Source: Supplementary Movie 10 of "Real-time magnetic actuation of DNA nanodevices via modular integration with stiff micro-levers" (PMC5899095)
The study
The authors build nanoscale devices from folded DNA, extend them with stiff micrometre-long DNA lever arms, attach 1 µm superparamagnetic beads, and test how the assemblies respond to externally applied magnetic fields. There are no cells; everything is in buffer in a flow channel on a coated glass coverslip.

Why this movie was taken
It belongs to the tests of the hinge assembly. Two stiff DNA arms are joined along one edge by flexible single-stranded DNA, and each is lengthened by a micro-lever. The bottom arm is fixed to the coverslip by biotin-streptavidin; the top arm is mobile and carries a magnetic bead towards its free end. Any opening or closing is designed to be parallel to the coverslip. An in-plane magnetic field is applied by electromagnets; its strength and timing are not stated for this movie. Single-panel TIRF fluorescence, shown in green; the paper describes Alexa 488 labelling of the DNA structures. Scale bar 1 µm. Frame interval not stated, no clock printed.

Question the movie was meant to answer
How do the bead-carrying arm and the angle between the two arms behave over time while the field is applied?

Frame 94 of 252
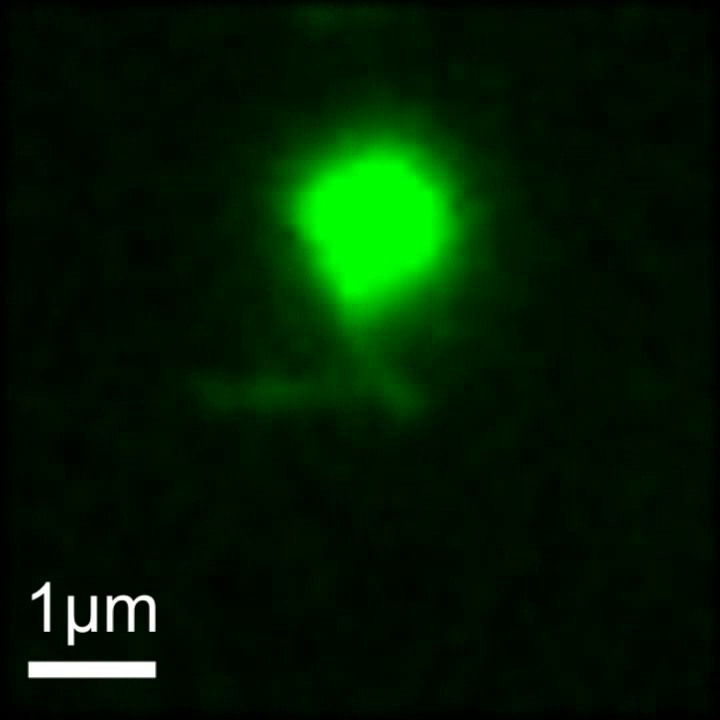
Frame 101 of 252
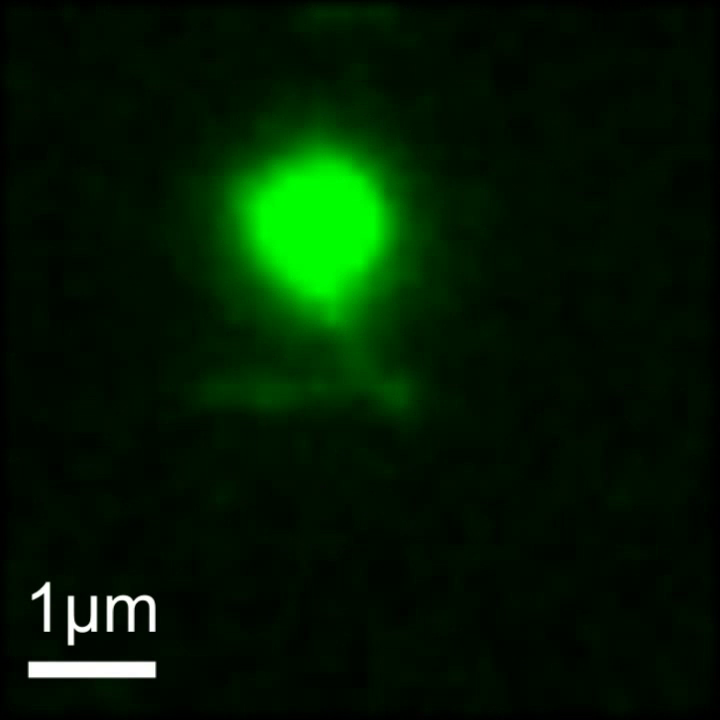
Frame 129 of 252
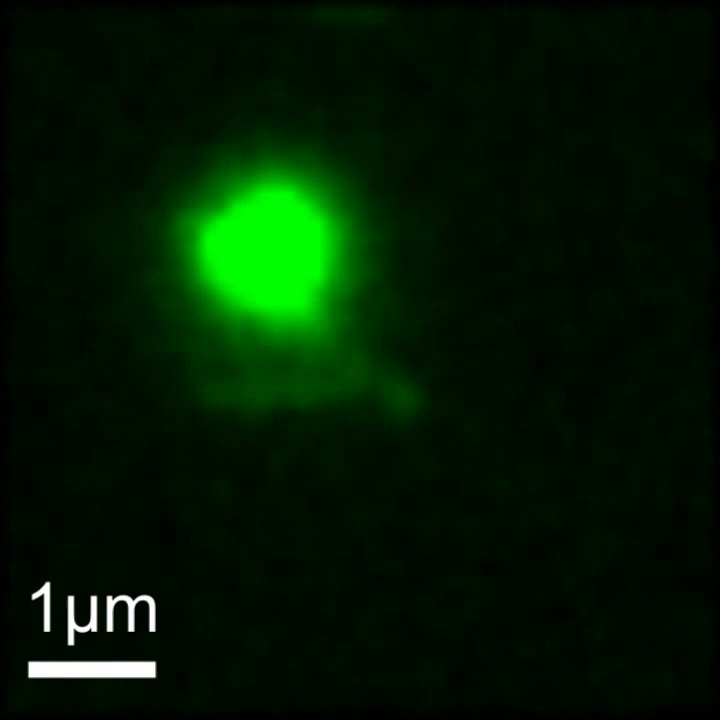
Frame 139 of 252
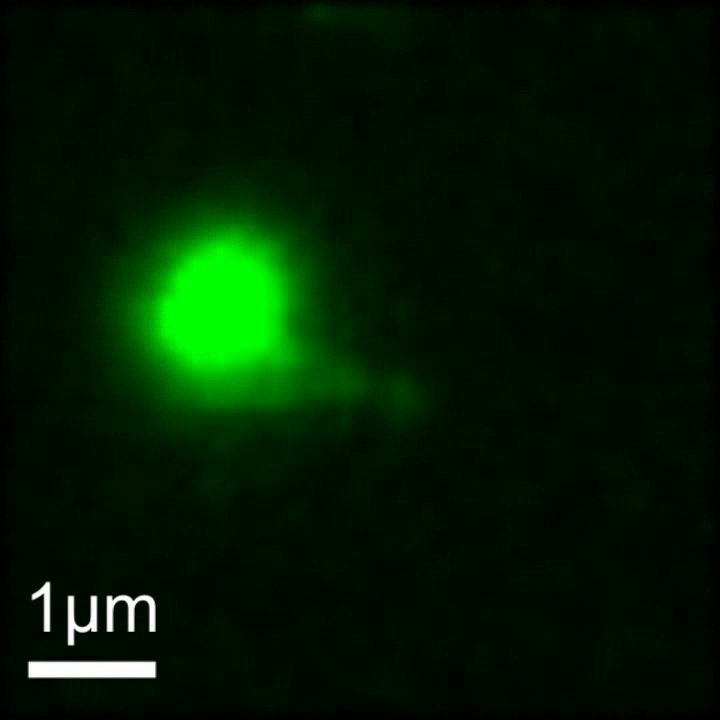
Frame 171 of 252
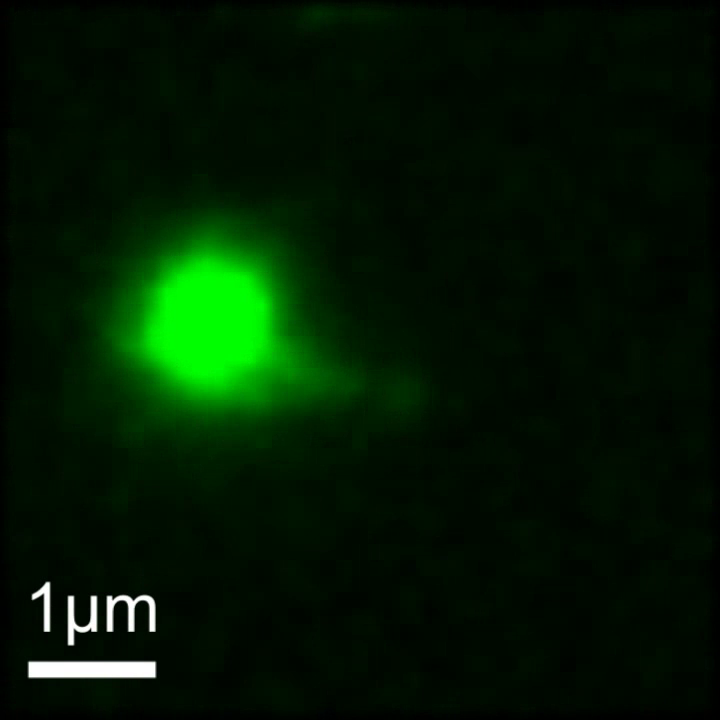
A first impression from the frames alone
The bead changes sides on its lever once and stays there. Seen: through the first opening, the open hold and the start of the second closure (frames 44-108), the bead sits to the open side of the visible lever. After the second closed hold (frames 201-251) the lever leaves the bead on its outer flank, so the bead sits to the closed side. A simple drag lag would reverse with swing direction, but both openings move the same way and show opposite offsets. Inference: the multi-link bead attachment yielded or re-formed, or the bead rolled across the lever, perhaps because field torque kept turning it while the lever was stopped near the anchored arm. Bead position would then be a history-dependent readout of hinge angle, and some field torque would go into the linkage.

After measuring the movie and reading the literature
Magnetic bead shifts once across its DNA lever
In one DNA hinge, after the second of two closed holds, the magnetic bead that drives it ended up on the other side of its lever and stayed there to the end of the movie, so the same bead position afterwards went with a different lever angle.

This is one event in one hinge, and its cause cannot be tested from the movie: there is no field record, no mark on the bead and no repeat.

The hinge is driven through a bead stuck to a stiff DNA lever, which the authors say rigidly couples bead motion to the device. I asked whether bead and lever keep a fixed relation through Movie 10. They do until late in the second closed hold, and then they do not. Before frame 140 two closings, an opening and an open hold lie on one curve of neck direction against bead bearing, with 2.6 degrees of scatter (90 frames). From frame 199 to the end all 43 frames lie off it, by a median of 16 degrees. Raw values separate in five of five bearing bins, and other outline thresholds give 11 to 20 degrees, with a few overlapping points at the lowest two. In averaged images the bead passes from the open to the closed side of the lever axis in five of five bins. A cruder fit gave a smaller displacement, so the size is uncertain.

Swing direction does not explain it, since the two openings differ by about 17 degrees. Drift does not: the foot barely moves at the event. The best control is Movie 9, which looks like the same hinge: 85 of 85 measured frames fall on Movie 10's early curve.

The change begins while the hinge is still closed, at about frames 194-195. It is not perfectly clean: the closed offset had been falling since the first hold, and bead-to-base distance grew in stages. A brightness rise coincides, but I now give it little weight, because late brightness in the open pose equals that of the first phases and a much larger flare near frame 50 left no step.

A rearranged bead attachment fits best. A kink at a lever joint hidden in the glare is the main rival, and levers in Supplementary Fig. 12 do look bent. Torque against the closed stop is a plausible trigger only: three of four closed holds produced nothing.

Text, Figs 2-5 and Supplementary Figs 10 and 12 do not report it; the paper speaks of bead orientation only as a difference between beads. Off-centre beads that rotate (PMC12895231) and weak digoxigenin links (PMC4582843) are known, so what is left as new is a lasting side change, seen once. Its use is a caution: in this assembly, bead position alone would misstate the lever angle after the event.

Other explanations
(a) Lever kink or partial break at a brick joint near or under the bead, 0.2. For: the stub tilt changes, the distance grows, and levers in Supplementary Fig. 12 look bent or kinked in places (my reading). Against: does not by itself explain the outline change.
(b) Out-of-plane roll or height change altering projection and TIRF light, as sole cause, 0.1. For: 0.8 light units gained in two frames while closed, brighter neck. Against: light at bearing 80-90 late is the same as early, and the 47-50 flare changed light far more without any offset step.
(c) A second fluorescent lever or fragment on the bead became the visible neck, 0.04. For: extra shoulder in the late outline. Against: base at nearly the same place (about 370 and 362 px, ~4 px of it drift).
(d) Drag lag, glare, drift or splice, 0.01. Against: swing-direction test, five thresholds, Movie 9 control, foot position.

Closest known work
Nearest: PMC12895231 (opened, passages): 1 and 2.8 um superparamagnetic beads with off-centre attachment, where bead rotation shows up as apparent tether motion. Same: bead rotation about an off-centre link corrupts a position readout. Left as new: a lasting change of side on a stiff lever, seen once.
PMC4582843 (opened, passages): digoxigenin/anti-digoxigenin is a weak link, breaking near 20 pN depending on loading rate. Differs: full rupture, not a re-seated bead.
PMC5899095 (source, opened): same device, variability between beads, no switch.
PMC9494703 (opened, passages): review repeating the source claims, no slip.
PMC13579214 (not opened): nanocubes on origami bundles, no micrometre bead.

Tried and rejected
Drag lag: rejected. Drift and pivot choice: do not remove the step. Threshold and ring choice: step survives, size varies from 11 to 20 deg. Frame-by-frame neck line fits: noisy, capture the bottom arm, and give a smaller late offset than; reported, not relied on. First pivot y=440 was too low; redone. Arm-end estimates in a check failed. Brightness jump as an independent marker: withdrawn as strong evidence. Splice: no sign at 194-202. Movie 8 fit: failed. Order of Movies 9 and 10 by bleaching: not settled. My first Movie 9 test was fitted to itself and had one scattered segment (401-501, SD 11.6); replaced by the comparison with Movie 10's early curve over bearings 45-137 deg.

